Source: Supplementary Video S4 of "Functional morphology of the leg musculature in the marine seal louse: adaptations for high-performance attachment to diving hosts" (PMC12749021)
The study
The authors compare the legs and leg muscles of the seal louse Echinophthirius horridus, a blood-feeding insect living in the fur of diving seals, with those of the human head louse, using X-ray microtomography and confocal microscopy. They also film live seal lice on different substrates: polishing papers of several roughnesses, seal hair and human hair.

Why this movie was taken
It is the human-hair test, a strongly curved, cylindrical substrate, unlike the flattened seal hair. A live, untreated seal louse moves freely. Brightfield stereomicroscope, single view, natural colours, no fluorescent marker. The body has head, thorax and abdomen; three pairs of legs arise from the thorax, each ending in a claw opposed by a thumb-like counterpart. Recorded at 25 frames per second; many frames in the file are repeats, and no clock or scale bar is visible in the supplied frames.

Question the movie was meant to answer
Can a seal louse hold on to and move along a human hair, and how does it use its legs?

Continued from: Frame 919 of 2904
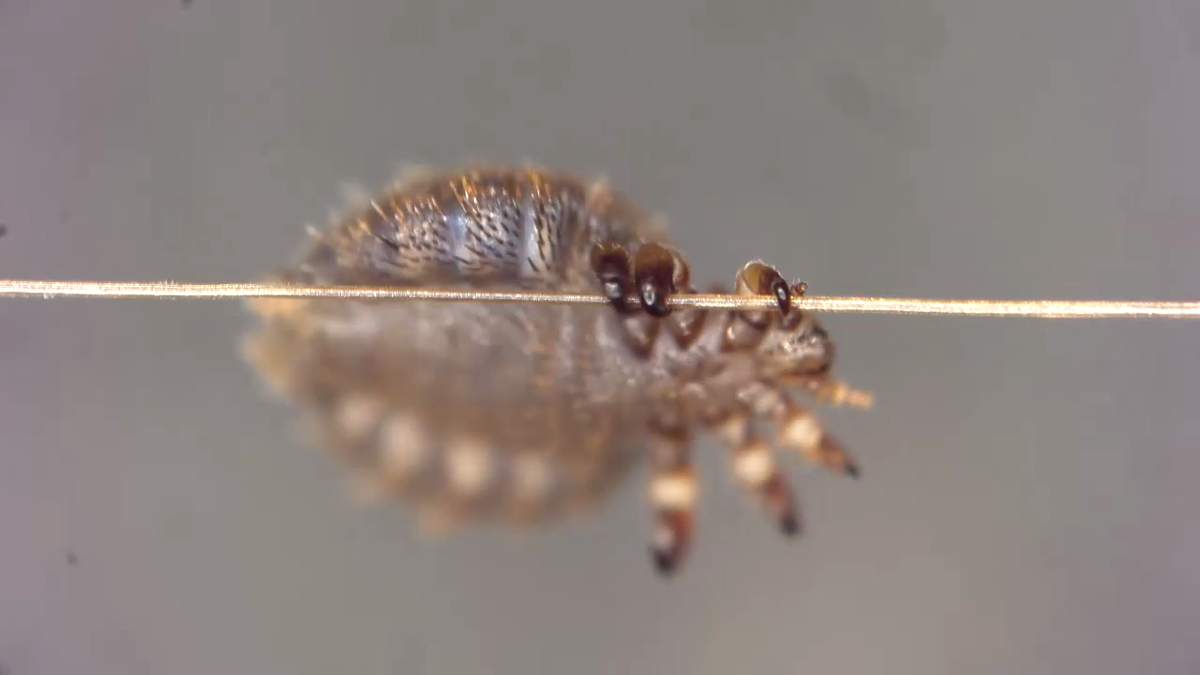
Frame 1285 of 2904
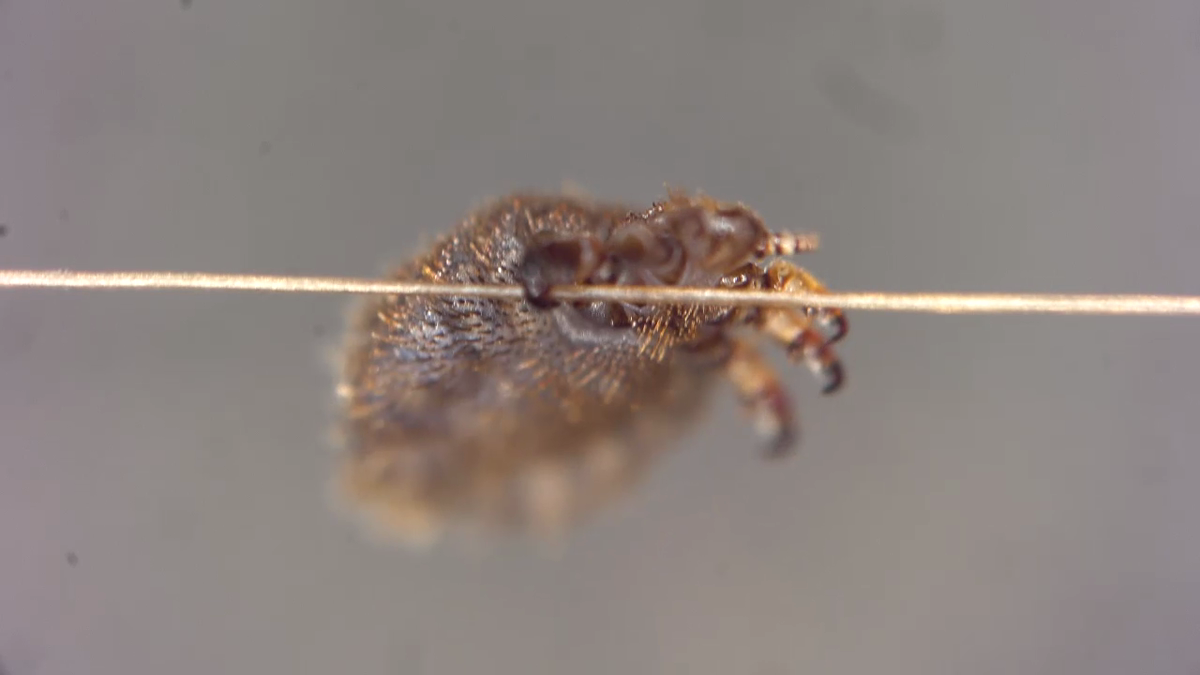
The louse makes one more short pull, then gives up stepping and pivots on a single clamp. The hind claw, whose closure was unclear, proves to be a firm anchor. As it holds, the middle claw moves ahead to just behind the foreclaw, both shift headward, and the body advances and briefly lines up with the hair. The hind claw does not follow this time; instead, the middle and foreclaws lift off, leaving it as the only clear hold.

The body then rolls about that claw and the head swings across to the other side of the hair, while the claw barely shifts. This repeats the earlier sign that one clamp can resist sliding yet allow rotation, now for several seconds. Muscles at the anchored leg's base probably drive the swing, perhaps helped by body weight.

The roll brings the opposite legs up to the hair ahead, where they reach past it without a clear grip. This could be another attempt to change sides.

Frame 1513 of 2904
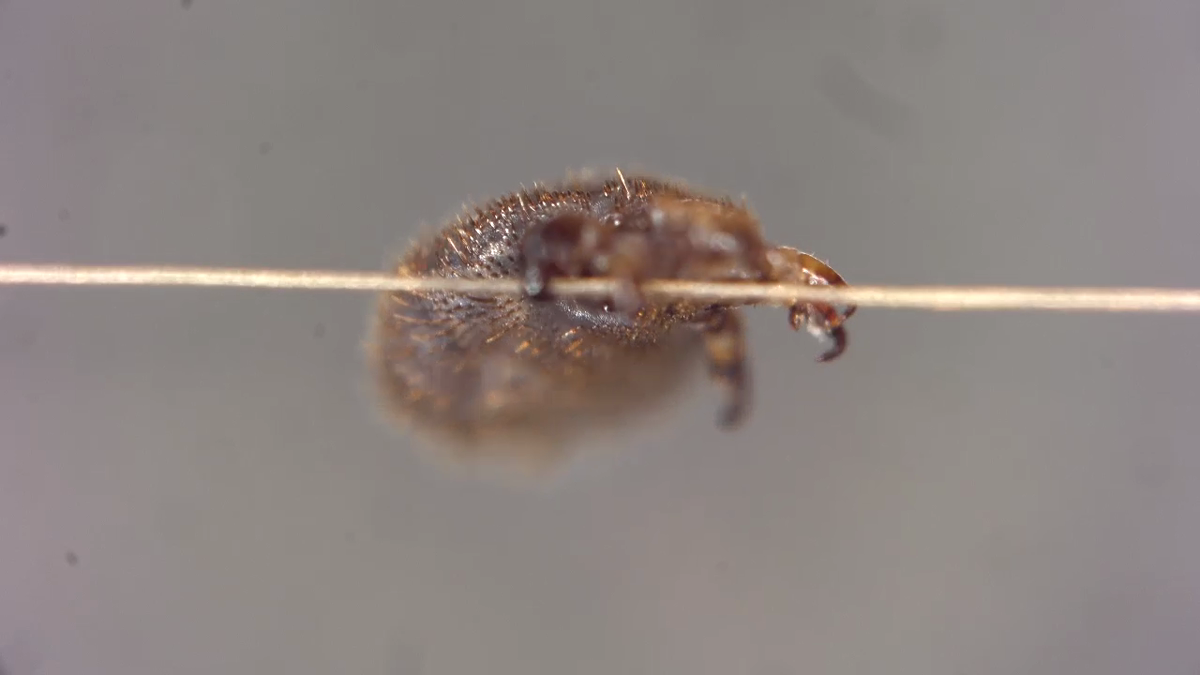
The louse hangs from one closed hind claw for about nine more seconds and keeps searching without walking. That claw stays at nearly the same point on the hair while the body swings around it: the abdomen first swings more crosswise to the hair, then quickly draws back toward it as the body rolls or tilts. One clamp therefore resists sliding on this round fibre through repeated changes in load direction. Sustained flexor tension, the hooked shape of the stiff claw, or both could hold it; the movie cannot separate them.

The opposite legs sweep repeatedly across and beyond the hair ahead, so the suspected change of sides is not completed. The middle leg on the gripping side briefly folds up beside the thorax, close to the anchor. By the end, a blurred slim leg part, probably the foreleg of that side, lies across the hair ahead of the anchor, and a curved claw reaches the hair beyond the head. Either could be a new hold, but neither closure is clear and no pull has followed.

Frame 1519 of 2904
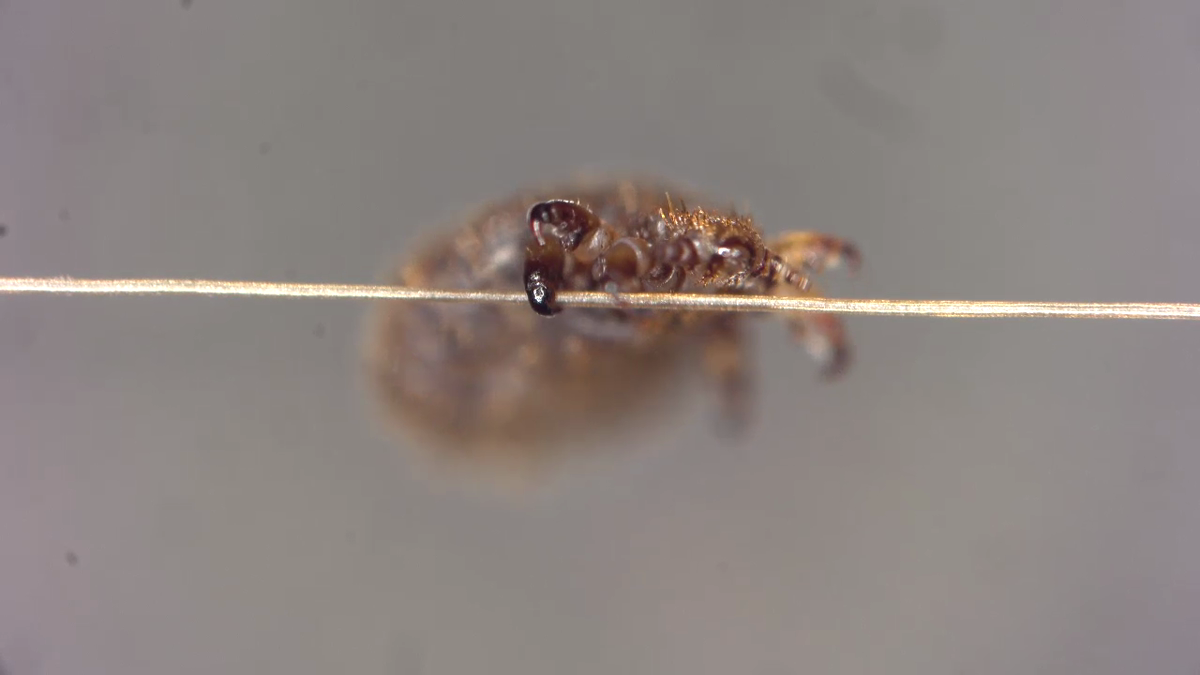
The louse keeps its hind-claw anchor and gains no second hold, so it neither walks nor turns in this quarter of a second. As focus moves to the plane of the hair, the anchor becomes clear: a stout, dark claw crosses the fibre and stays with the hair through a small shared shift. A second dark leg end is folded just above it, its hook empty; it is probably the middle leg's and carries no load. The legs beyond the head blur while the hair sharpens, so they lie at a different depth. The claw I suggested might be a new hold there is therefore probably not gripping, and it now lifts clear of the hair while its neighbour stays with no visible hold. The blurred part ahead of the anchor sharpens into the slim foreleg, whose tip reaches the hair but shows no grip.

The lifted leg is probably still feeling for a foothold. The segmented antenna, now visible, points toward the hair close by. In lice generally antennae carry touch and chemical sensors, so it might help locate the fibre, but contact is not clear.

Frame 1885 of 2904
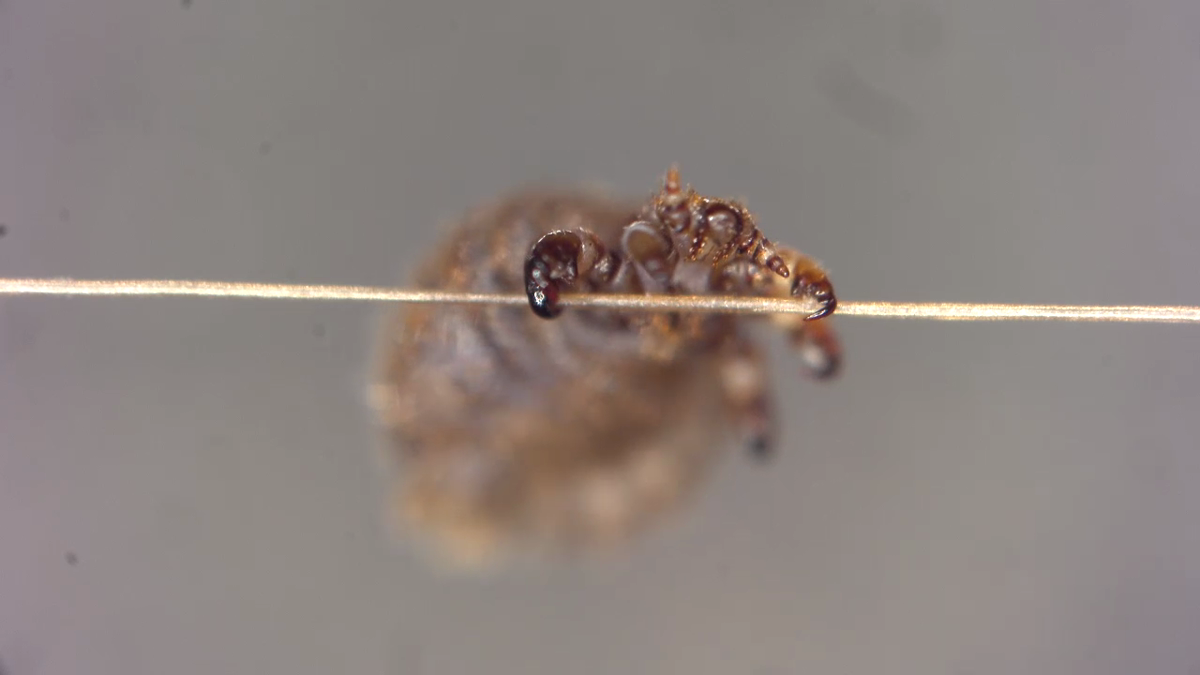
The louse stays on its hind-claw anchor for roughly another 15 seconds and tests new footholds with three other legs without turning any into a step. The stout claw keeps its place on the hair while the abdomen rolls and ends more crosswise, with the head angled away from the fibre. The middle leg on the same side works right beside the anchor: its hook repeatedly lifts empty and folds back over the anchor, but twice, for roughly a second or two each time, its tip crosses the hair. The second time it stands clear of the anchor, and the foreleg crosses the hair just ahead of it, briefly giving the three-claw stance of a walk; then the middle leg lifts off again. The middle leg could share the load at such moments, so the hind claw is not always the only contact.

The slim foreleg stretches over the hair several times and each time draws back, its hook passing beyond the fibre without closing on it. The leg beyond the head reaches the hair early, returns to a blurred depth, then comes back to almost the same spot. Its dark tip now crosses the fibre in sharp focus, making this a better candidate for a second hold. None of these contacts brings a pull: the louse has probably touched the hair without securing it, or has not loaded the grip. Finding the fibre thus seems easier than enclosing it.

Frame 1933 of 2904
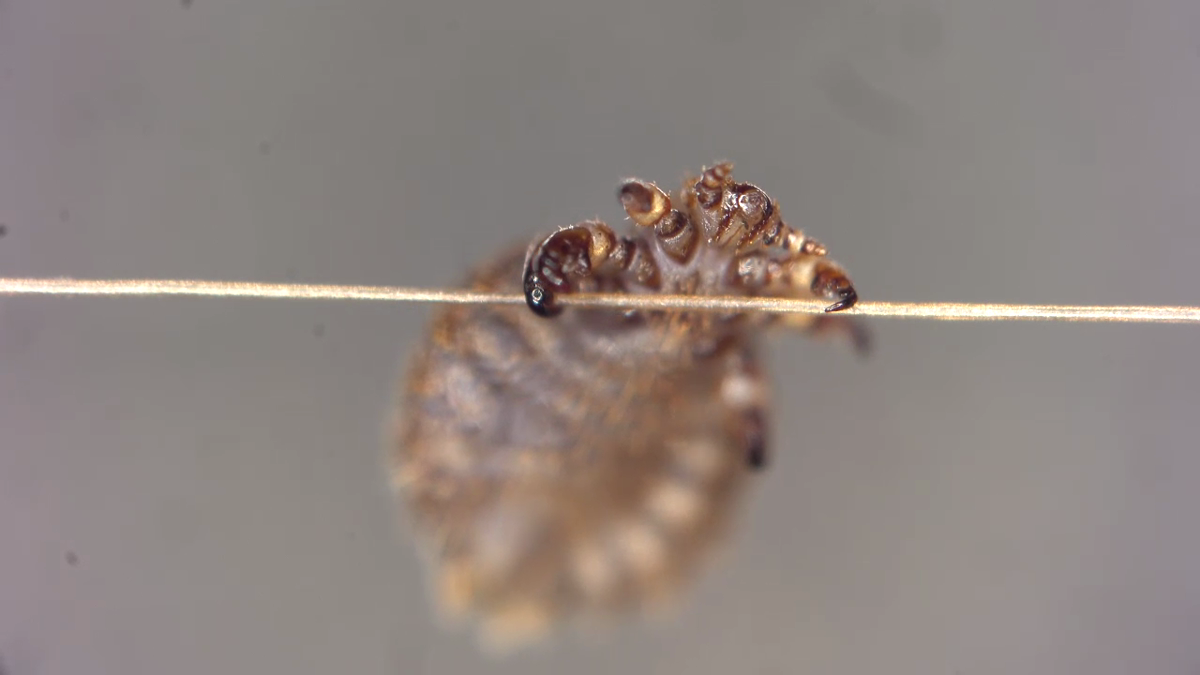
The louse braces between its hind-claw anchor and the claw beyond the head while its body swings more crosswise to the hair, still without stepping. The anchor stays put. The far claw moves outward along the fibre, slightly widening the span, during the same first half-second or so as most of the abdomen's swing, then keeps its place for over a second. This strengthens the case for a second hold. The early shift suggests that the claw slid or rotated before settling, probably because it was only lightly closed, and its load remains unknown. Leg-base muscles, body weight or both could drive the swing.

Meanwhile a smaller leg between the anchor and the head unfolds away from the hair, while a free leg near the far claw swings headward. Neither catches the fibre. An antenna briefly points toward the far leg and then away, probably probing. Holding is secure, but the louse still does not turn this wider stance into a pull.

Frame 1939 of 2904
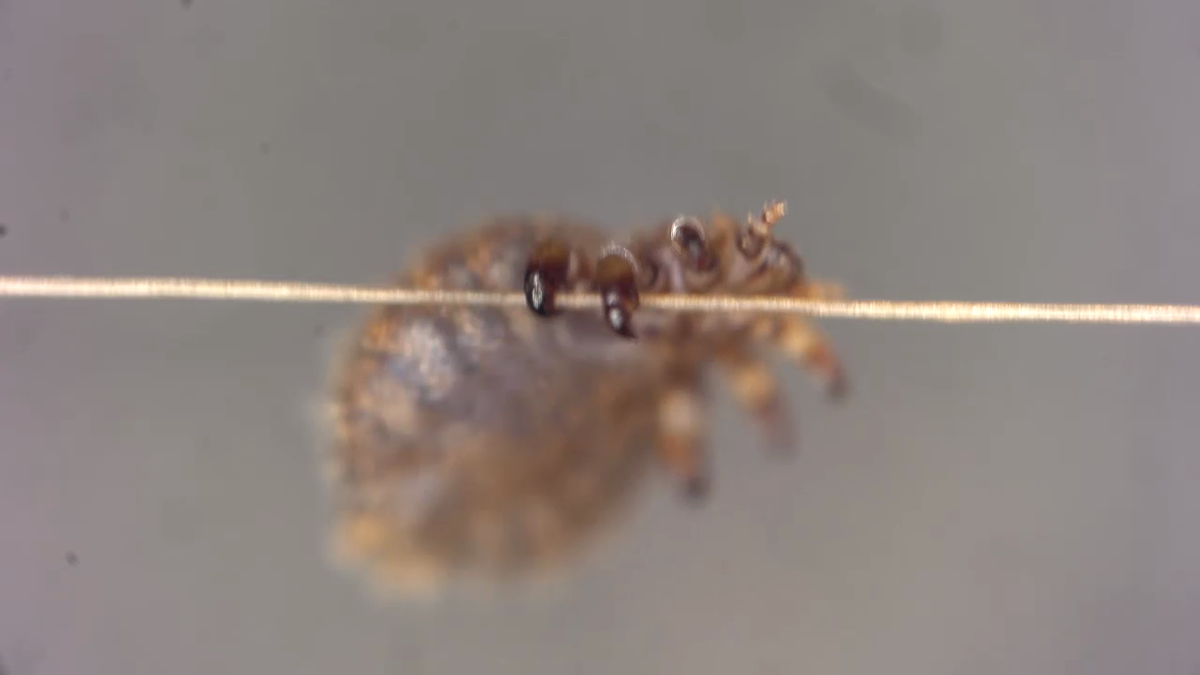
The louse breaks its wide stance and shifts support back to one side of its body. The middle leg's stout, dark claw, which had been folded over the hind-claw anchor, first slips forward from it while the far claw still crosses the hair. The far claw then lifts off, and within about a quarter of a second the middle claw has moved headward and hooks across the fibre. The anchor keeps its place, so this looks like a new foothold laid beside a fixed one, although the middle claw's closure is unclear.

The body swings from crosswise to oblique, its head turning along the hair, probably because losing the far brace lets the leg-base muscles or body weight rotate it. The three opposite legs fan out without a hold, and the near foreleg has not caught the hair. The stance resembles the earlier one-sided walk, but no pull has followed.

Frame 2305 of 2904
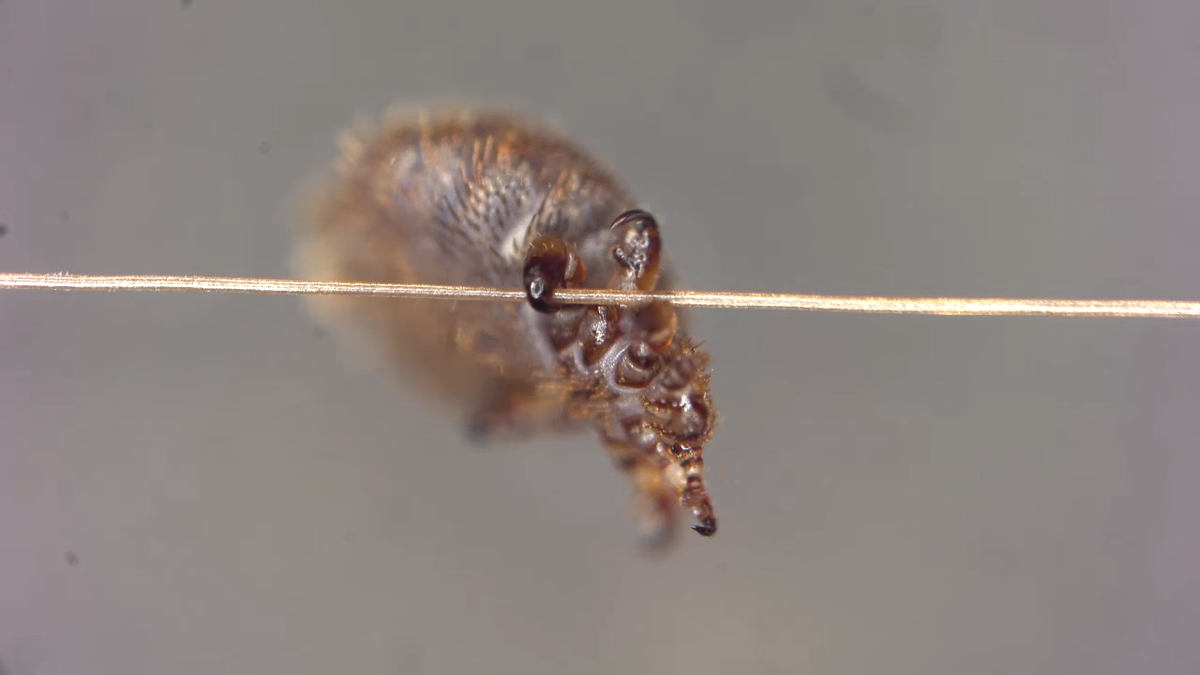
The louse drops back from a possible three-claw stance to one clamp, and the body swings around it again without walking. Early on, the foreclaw reaches the hair ahead of the middle claw as the body lines up with the fibre, briefly resembling the start of a walking cycle. The middle claw then lifts clear and the foreclaw soon leaves too, so neither hold is turned into a pull.

The hind claw alone keeps its place for roughly the last ten seconds while the head swings across and away from the hair. No second claw now overlaps it, so this is cleaner evidence that one clamp can resist sliding yet allow rotation. The swing probably follows the loss of the forward holds, driven by leg-base muscles, body weight or both.

The roll brings the underside of the thorax and its leg bases into focus. The middle leg now stretches past the hair with its hooked claw empty: it can reach the fibre but has not enclosed it. The opposite legs fold and spread beyond the head, also without a hold.

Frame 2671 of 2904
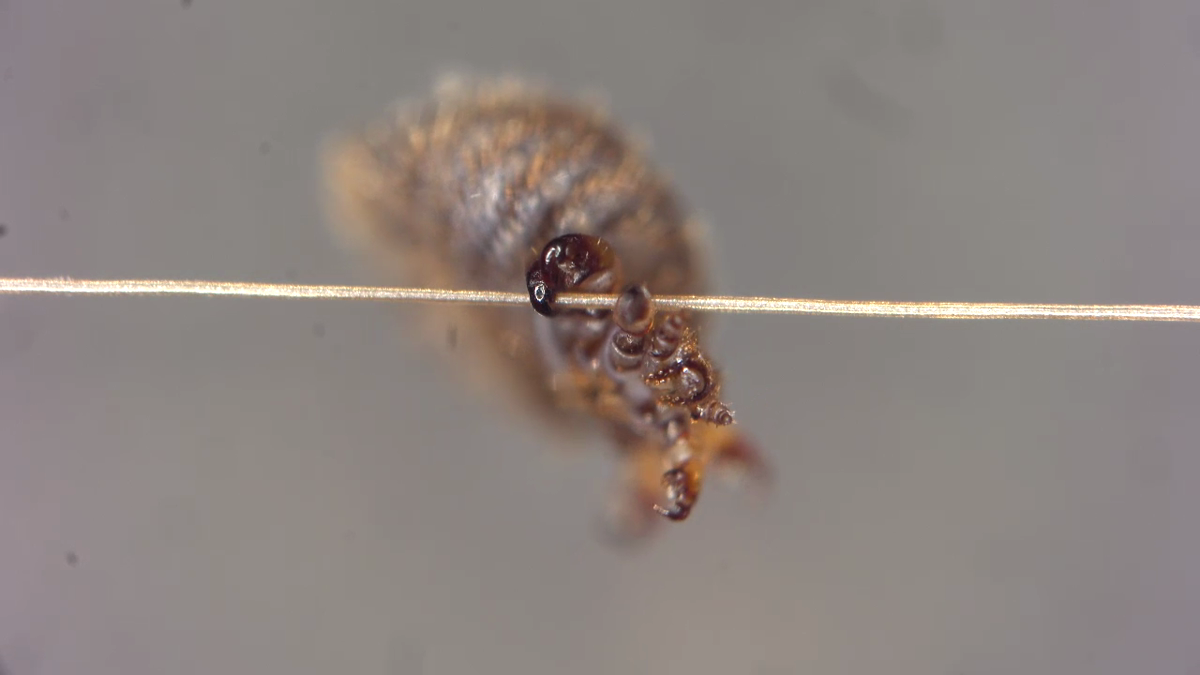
The louse hangs from its hind claw for almost 15 more seconds and draws the empty middle leg back beside that anchor, but still does not walk. The hind claw keeps its place while the body swings closer to the hair's line, then turns crosswise again. This extends the evidence that the clamp resists sliding yet permits rotation; leg-base muscles, body weight or both could drive the swing.

The middle leg folds in within about two and a half seconds. Its hook then moves away from the anchor and back over it, at one point with its tip at the edge of the hair, and ends overlapping the hind claw. It may share the load there, but no enclosure of the fibre is clear; it could instead be catching on the neighbouring leg.

The foreleg first folds beneath the thorax, then raises its blunt end to the hair, again without a visible hook around it. The opposite legs flex and spread beyond the head in free space. Without a secure hold ahead, the louse has no forward anchor to pull against.

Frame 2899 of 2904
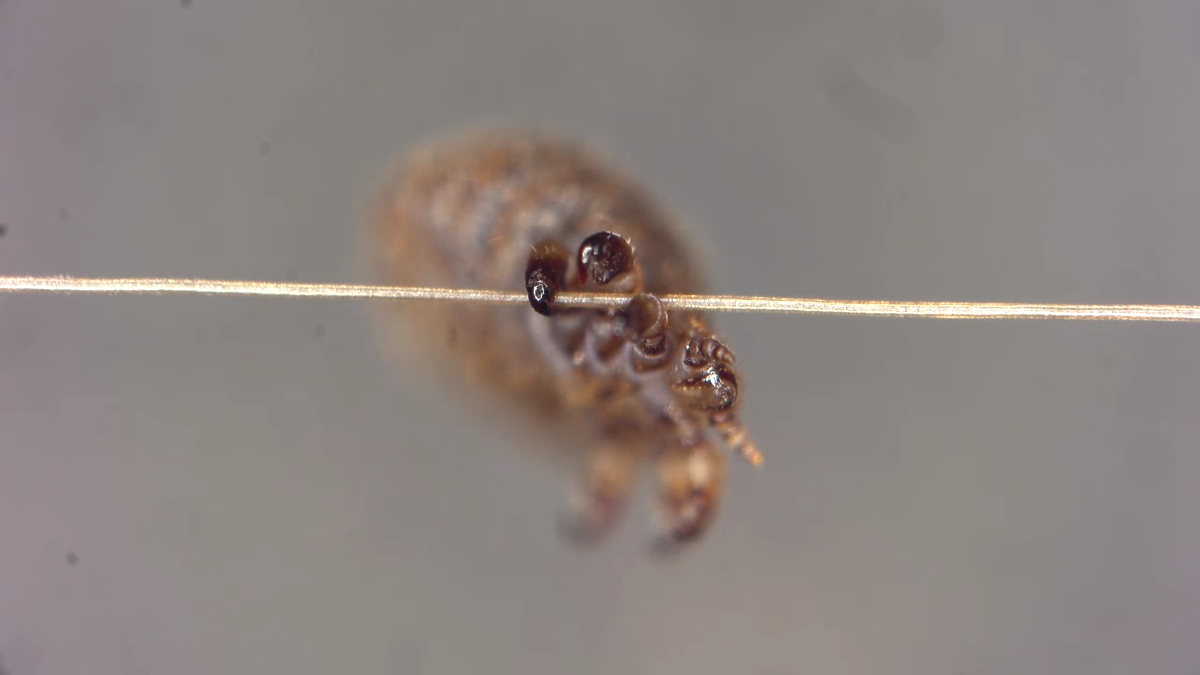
The louse ends the movie hanging from its hind claw, still reaching with the middle leg but unable to secure a second hold. Within about a second and a half, the middle leg lifts its empty hook off the anchor and stretches past the hair. By about four and a half seconds it has folded back, then it edges away from the anchor without its claw crossing the fibre. The hind claw keeps its place throughout, so the overlap I thought might share the load was probably not a working grip.

The foreleg's blunt end stays near the hair without a visible hook, an antenna swings up toward the fibre, perhaps probing, and the opposite legs stretch and fold in free space. Late on, the abdomen draws closer to the hair as the body probably tilts about the clamp.

Overall, this louse can hold and walk along a round hair. Holding is dependable, one clamp apparently lasting over half a minute, but walking comes only in short bouts, perhaps because re-gripping so thin a fibre is difficult; low motivation to walk cannot be excluded.

